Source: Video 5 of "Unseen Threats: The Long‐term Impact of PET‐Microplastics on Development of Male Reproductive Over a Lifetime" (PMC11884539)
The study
The authors feed male C57BL/6N mice irregular polyethylene terephthalate (PET) microplastic particles, ground from water bottles, at 5 mg per week from 5 to 34 weeks of age, and compare their testes, epididymis and sperm with those of control mice (CON).

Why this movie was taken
It is one of six videos (S1-S6) made to compare sperm motility in the CON and PET groups. The label "CON (2)" in the first frame marks it as a control sample, presumably the second one; the label and scale line are absent from the last frame, and whether the whole file is one control recording is not stated. Sperm for the count came from the cauda epididymis in phosphate buffered saline; the videos probably use the same source. Single panel, brightfield, no fluorescent marker or stain described, Leica DM500 with a 10x or 40x objective (which one is not stated). Scale bar 30 µm. Frame interval and playback speed are not given.

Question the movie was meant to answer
How do sperm from a control mouse move, as a reference for comparison with sperm from PET-fed mice?

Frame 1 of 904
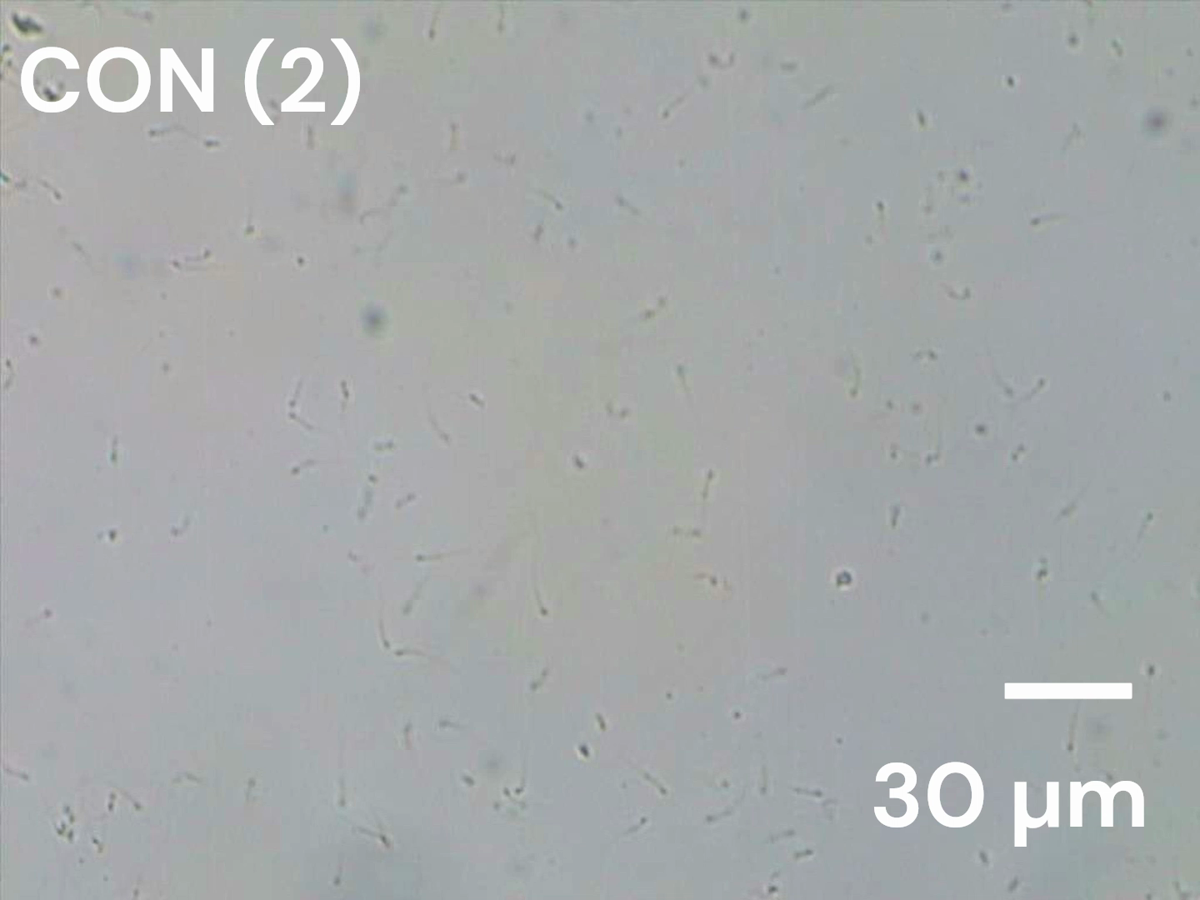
These are mouse sperm, probably released from the cauda epididymis, where they are stored mature but nearly quiescent. Each has a compact head carrying the paternal genome, a midpiece wrapped in mitochondria, and a long flagellum. In mammalian sperm generally, dynein motors slide the axoneme's microtubules to bend the flagellum, using ATP from midpiece respiration and from glycolysis along the principal piece; bicarbonate and calcium, through cAMP/PKA and CatSper, set the beat. If the medium is plain PBS, it supplies no sugar, bicarbonate or calcium, so internal reserves would drive swimming and hyperactivation would not be expected. The study asks whether swallowed PET harms sperm; this control gives the reference.

The population is well dispersed, with dozens of cells pointing in all directions and only small groupings, such as near the lower left corner, so most have room to swim freely. Many show a dark head with a short stretch of tail, some nearly straight and others curved; the thin distal flagellum has too little contrast to follow. Dots without visible tails could be end-on heads, round cells or debris. By the scale bar the visible head-and-tail stretch is only about 8 µm, roughly what is usually given for a mouse sperm head alone (whole cell about 120 µm). The bar therefore probably understates distances several-fold, and I would not derive speeds from it. Bent tails alone cannot separate beating cells from immotile ones; later frames must do that.

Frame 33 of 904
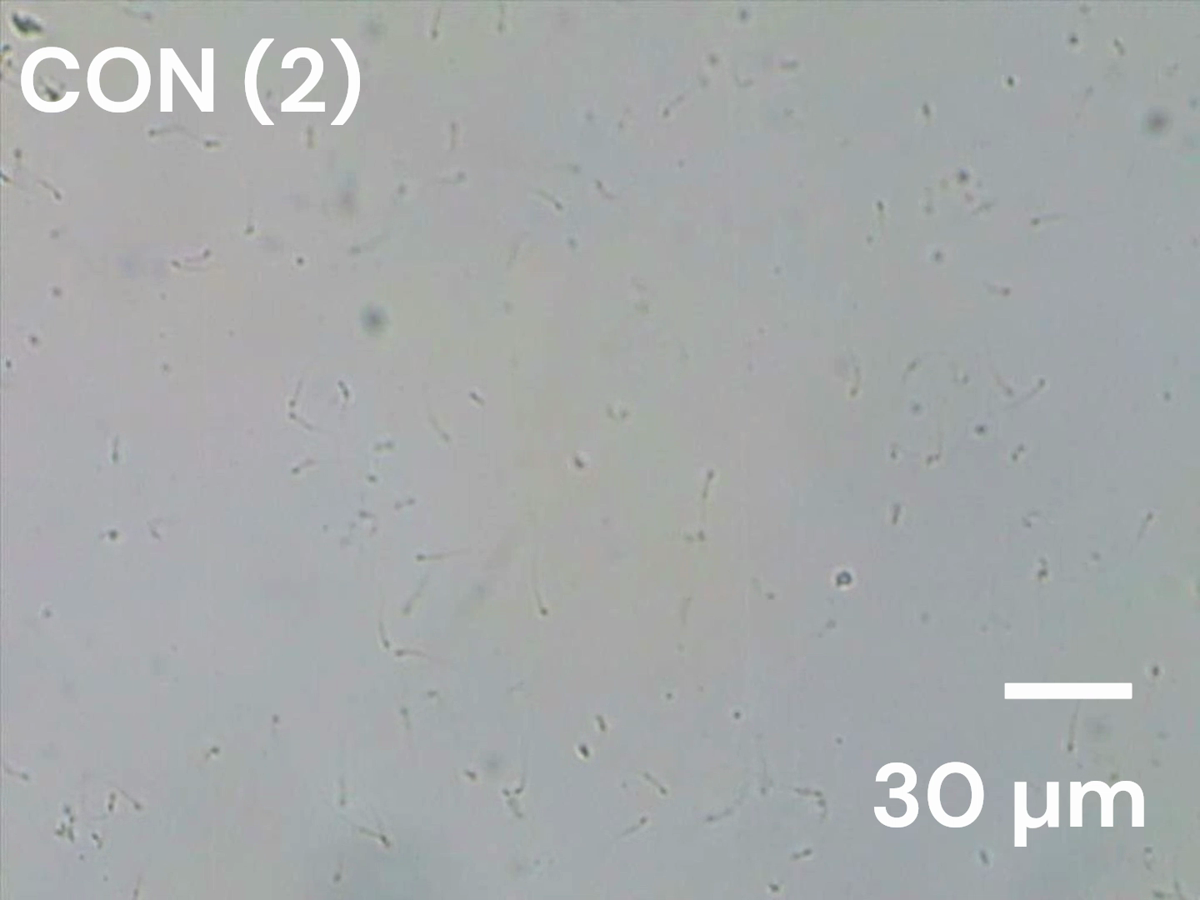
The control sperm split into active and still cells: some flagella are bending and moving their cells, while many neighbours hold both position and visible posture. The still group includes the V-shaped pair left of centre and the pair with touching heads below it. The movers already take different directions, one climbing above and right of the centre and another going left in the left part of the field, so a single bulk flow does not explain them. Cells fixed to the glass would stay put even in a current, so the still cells do not settle that question.

Among the active cells, one just above the centre repeatedly changes its bend and orientation with little net travel, as does a cell below it. This suggests a working axoneme whose thrust is being wasted, probably because the head is tethered to the glass, common in protein-free saline. Another just below the centre alternates between a dot and a head with tail, then is no longer visible there, consistent with rolling and swimming out of focus. Others relocate.

The still cells could be quiescent, energy-depleted, dead or stuck; without a viability stain, these cannot be separated. Beat frequency cannot be read at this sampling.

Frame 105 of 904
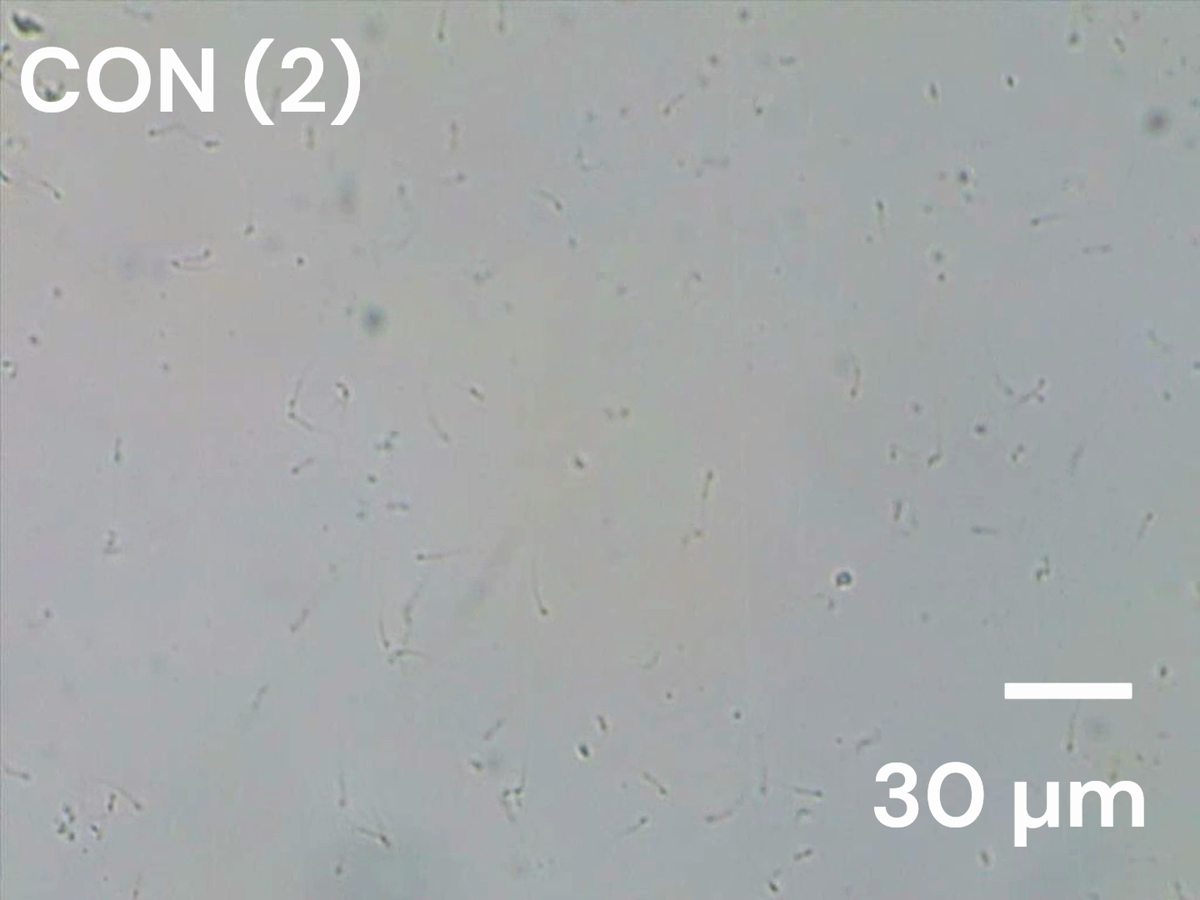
The control sample keeps its two states: the active sperm still have ATP to bend their flagella, but only some turn that work into travel. The cell just above the centre goes on flexing and turning on one spot, which strengthens the idea that it is held at the head. In other work, mouse sperm loosely tethered at the base of the head likewise keep beating and often rotate about the attachment (PMC4354980). A cell lower right of it also keeps changing shape beside a straight neighbour that never bends. These two share the same fluid, so the difference lies in the cells or their attachment to the glass.

Other sperm are free: cells have appeared in open spaces to the lower left and right of the centre, while others have left their places in the right half. Above and right of the centre, one climbs steadily by two to three visible cell lengths, dimming, shrinking to a dot and lengthening again on the way, as expected of a progressive cell that rolls. Lower left of the centre, another swims up from below and reaches the touching-heads pair, which does not move. The V-shaped pair also remains fixed. Nothing shows a general loss of motility or a switch to hyperactivation over this interval.

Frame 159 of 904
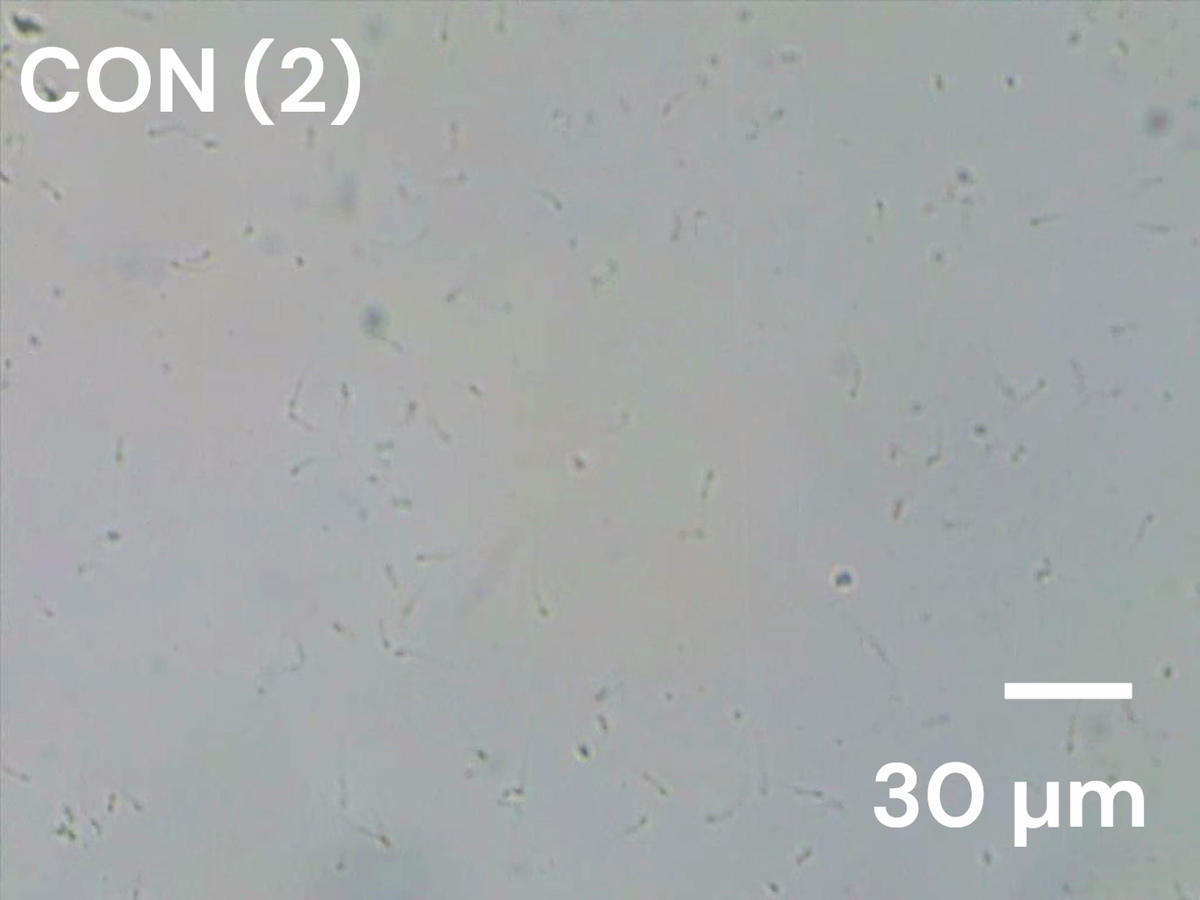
The control sperm keep beating, and neighbours a few cell lengths apart still differ in whether that work becomes travel. The clearest case is at the touching-heads pair left of the centre. Two swimmers that overlap the pair at the start separate from it and from each other: one goes left and then up and left, the other climbs past the fixed, slanted cell above the pair, hooking and straightening as it goes. The pair itself stays put. Two steady paths that part from the same place fit propulsion better than drift, and show that both cells passed through without being caught.

Beside the fixed V-shaped pair, another cell keeps curling into a hook and straightening at one place, and the cell just above the centre still flexes too. Repeated bending without progress means their dyneins still have ATP, and probably reflects tethering to the glass.

Elsewhere, free sperm have left or entered view, including one at the lower right. Motility is not visibly declining, but without viability data, the still cells remain unexplained.

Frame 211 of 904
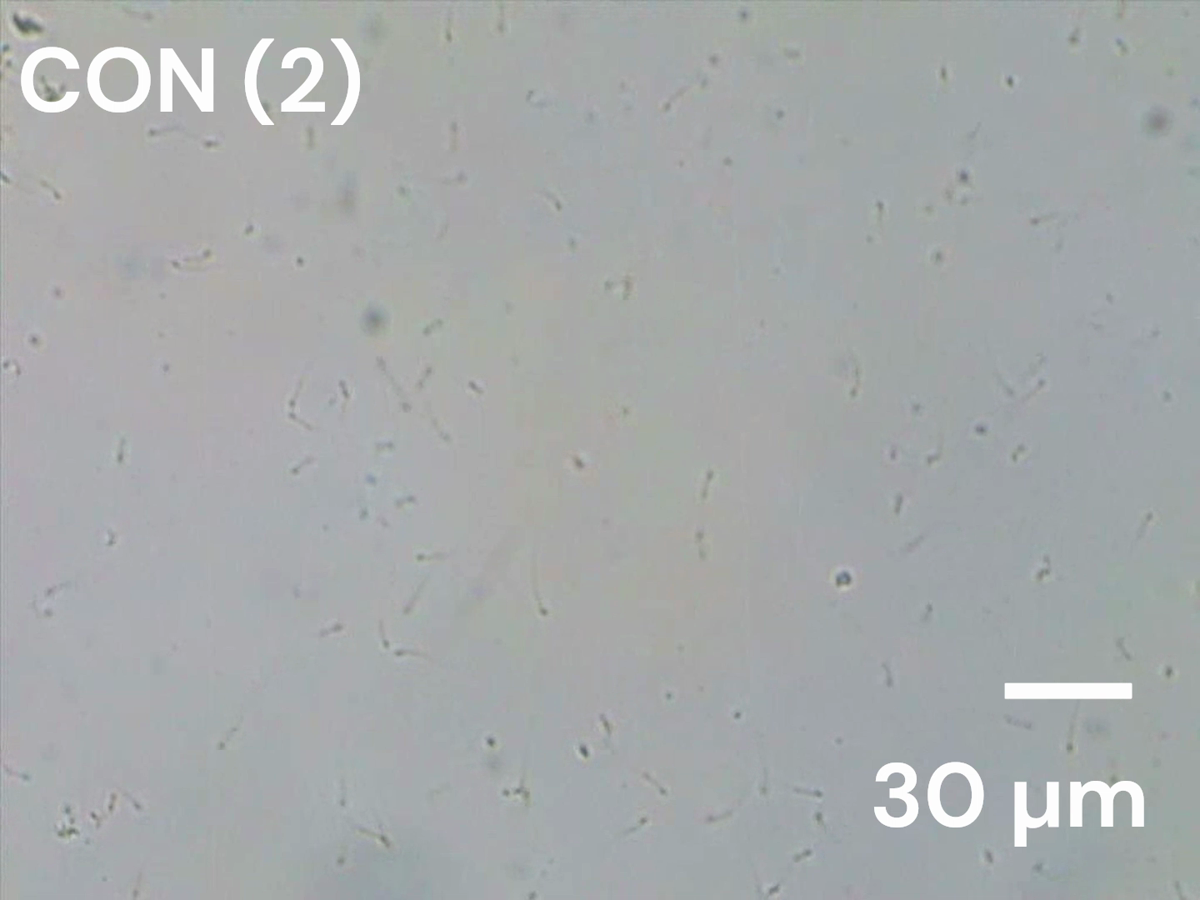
The active sperm still beat with no visible slowing, and the cell just above the centre now appears to bend in three dimensions. On one spot it goes from a hook to a dot, back to a head with tail, then to a dot again. Its flagellum is probably swinging out of the focal plane around an anchored head. The cell lower right of it also pivots, while its straight neighbour stays rigid.

Higher up, a second sperm swims in from the upper right and reaches the flexing cell I described earlier. They line up, then form a U and a compact bend, staying close without clear onward travel. This could be a passing encounter or brief contact; overlapping outlines do not separate the two.

Upper left of the centre, another sperm edges steadily down and left, changing shape as it goes, so its bending yields real progression. The V-shaped and touching-heads pairs remain still, while the free cells approach and leave on different headings, so shared flow is again an unlikely cause.

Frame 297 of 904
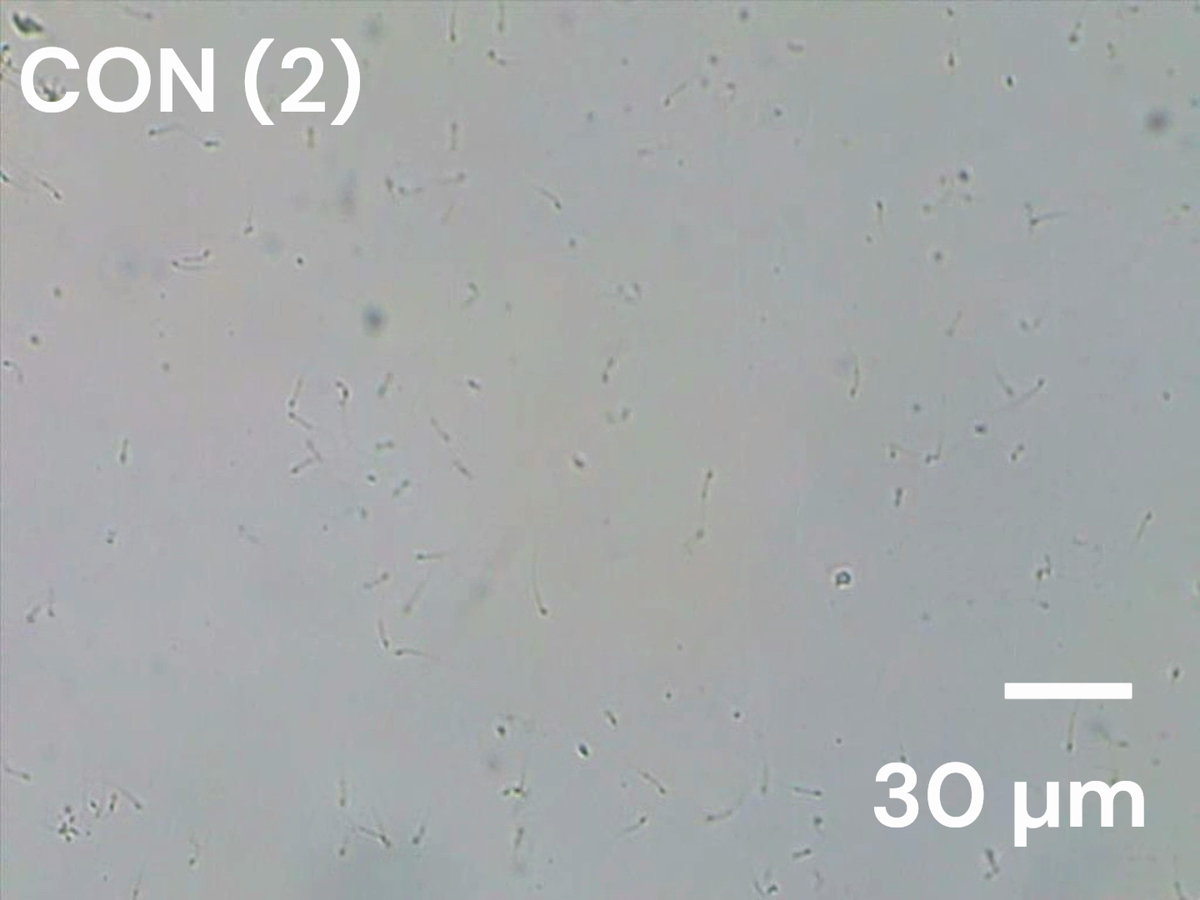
Several control sperm now clearly turn flagellar work into forward travel, and their headings show that each drives itself. Near the V-shaped pair, two sperm approach, pass each other and separate, one going steadily up and right, the other down and left. Just below, a third slides down and right past a neighbour that holds its place. Opposite directions in the same fluid cannot come from flow, and progress is gradual, with shapes changing on the way as expected if cells roll.

The encounter above the centre also resolves: one cell stays and keeps flexing, while the other leaves downward in small steps. This favours a passing meeting over lasting attachment. The departing sperm now nears the cell just above the centre, which still alternates between dot, dash and hook on its spot.

The hooking cell beside the V-shaped pair still bends, so energy supply has not visibly failed in either free or apparently tethered cells. The V-shaped and touching-heads pairs remain still, for reasons these images cannot settle.

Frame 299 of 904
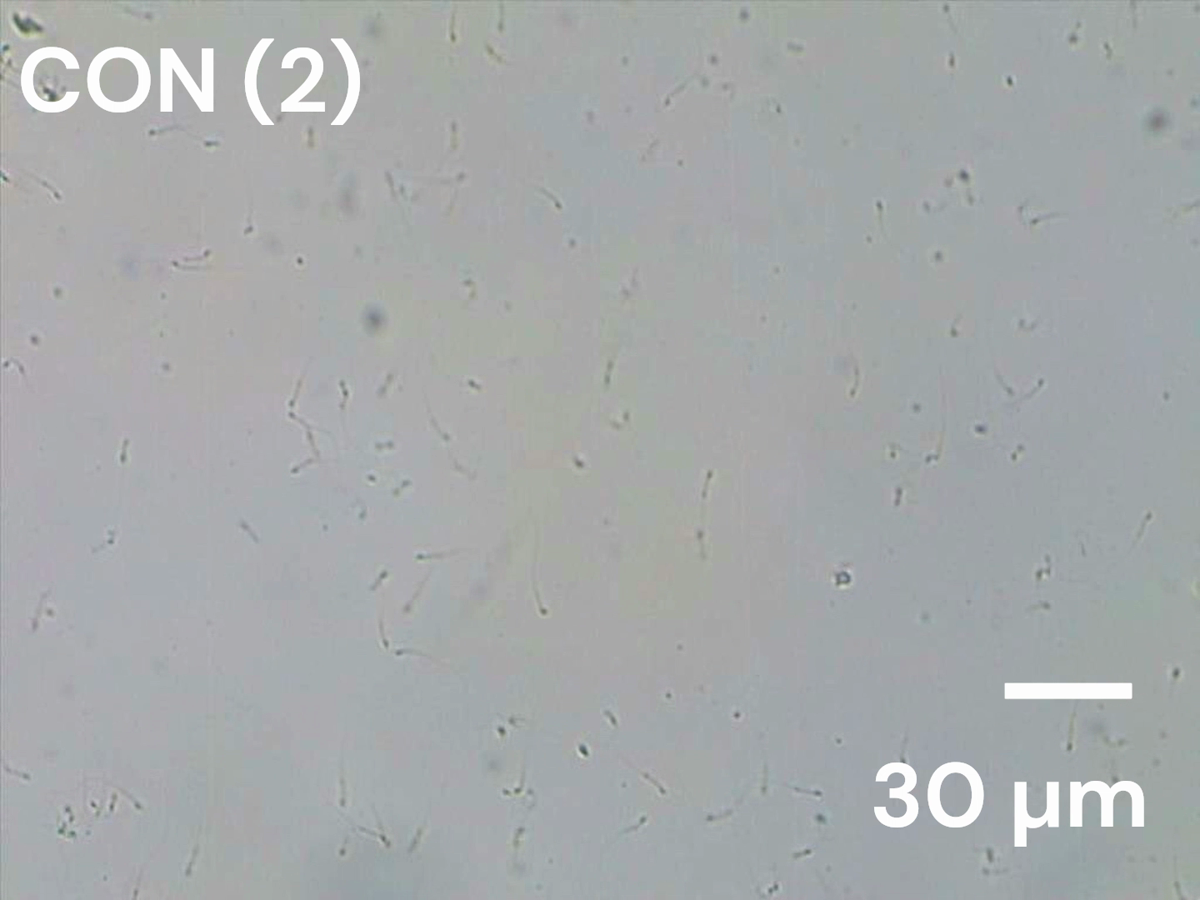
The sperm change flagellar posture much faster than they travel: in just two frames several bend or straighten while barely changing place. The upper flexing cell above the centre goes from a broad, curled outline to a more upright one. Below it, the sperm approaching the tethered cell straightens from a bent shape. Right of the centre line, the lower cell of an end-to-end pair swings its tail from slanting to nearly vertical. This fits a beat in which each bend cycle, powered by dynein sliding, yields only a small step, though two frames give no frequency.

Thin distal tails also become clearer on many cells, including the V-shaped pair, whose heads stay put. That shared gain probably reflects refreshed image detail rather than sperm being activated together. It supports the idea that much of each flagellum was hidden by low contrast, so an unchanged visible outline is weak evidence of immotility.

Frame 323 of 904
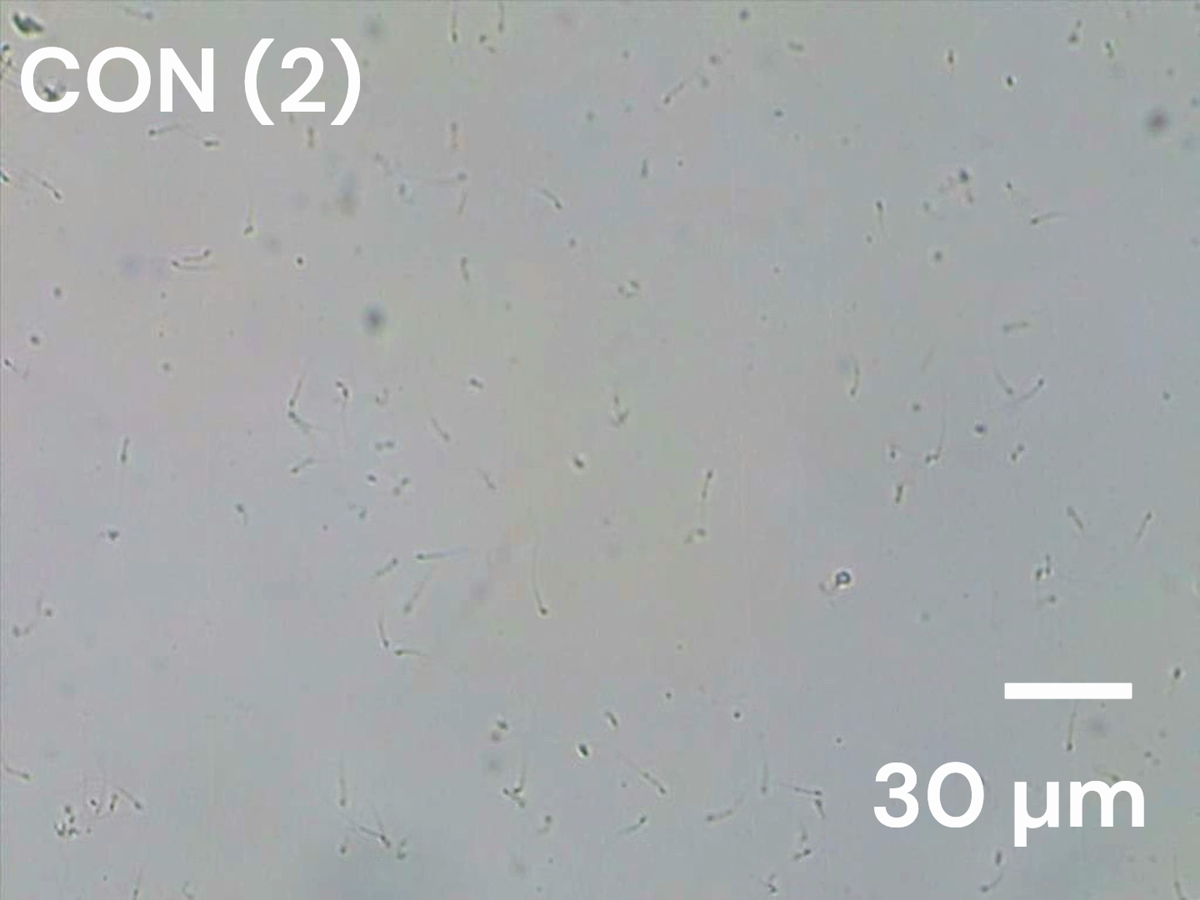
Free control sperm keep gaining ground in small steps, while apparently anchored neighbours spend the same kind of beat on turning. The swimmer above the centre moves down until its outline merges with that of the tethered cell. The two briefly read as one long, drawn-out shape, then as a compact one. Overlap in projection explains this as well as contact does, so I would not claim that they have stuck together.

In the end-to-end pair, the lower sperm straightens, hooks to one side, straightens and hooks again beside an upper cell that holds its place. Repeated reversals at one spot probably reflect dynein-driven bending against a fixed head. The upper flexing cell likewise bends and reopens without travelling.

Toward the right, another sperm advances down and left, changing orientation and then fading, consistent with rolling and leaving focus. The V-shaped and touching-heads pairs stay put, and overall activity has not visibly declined.

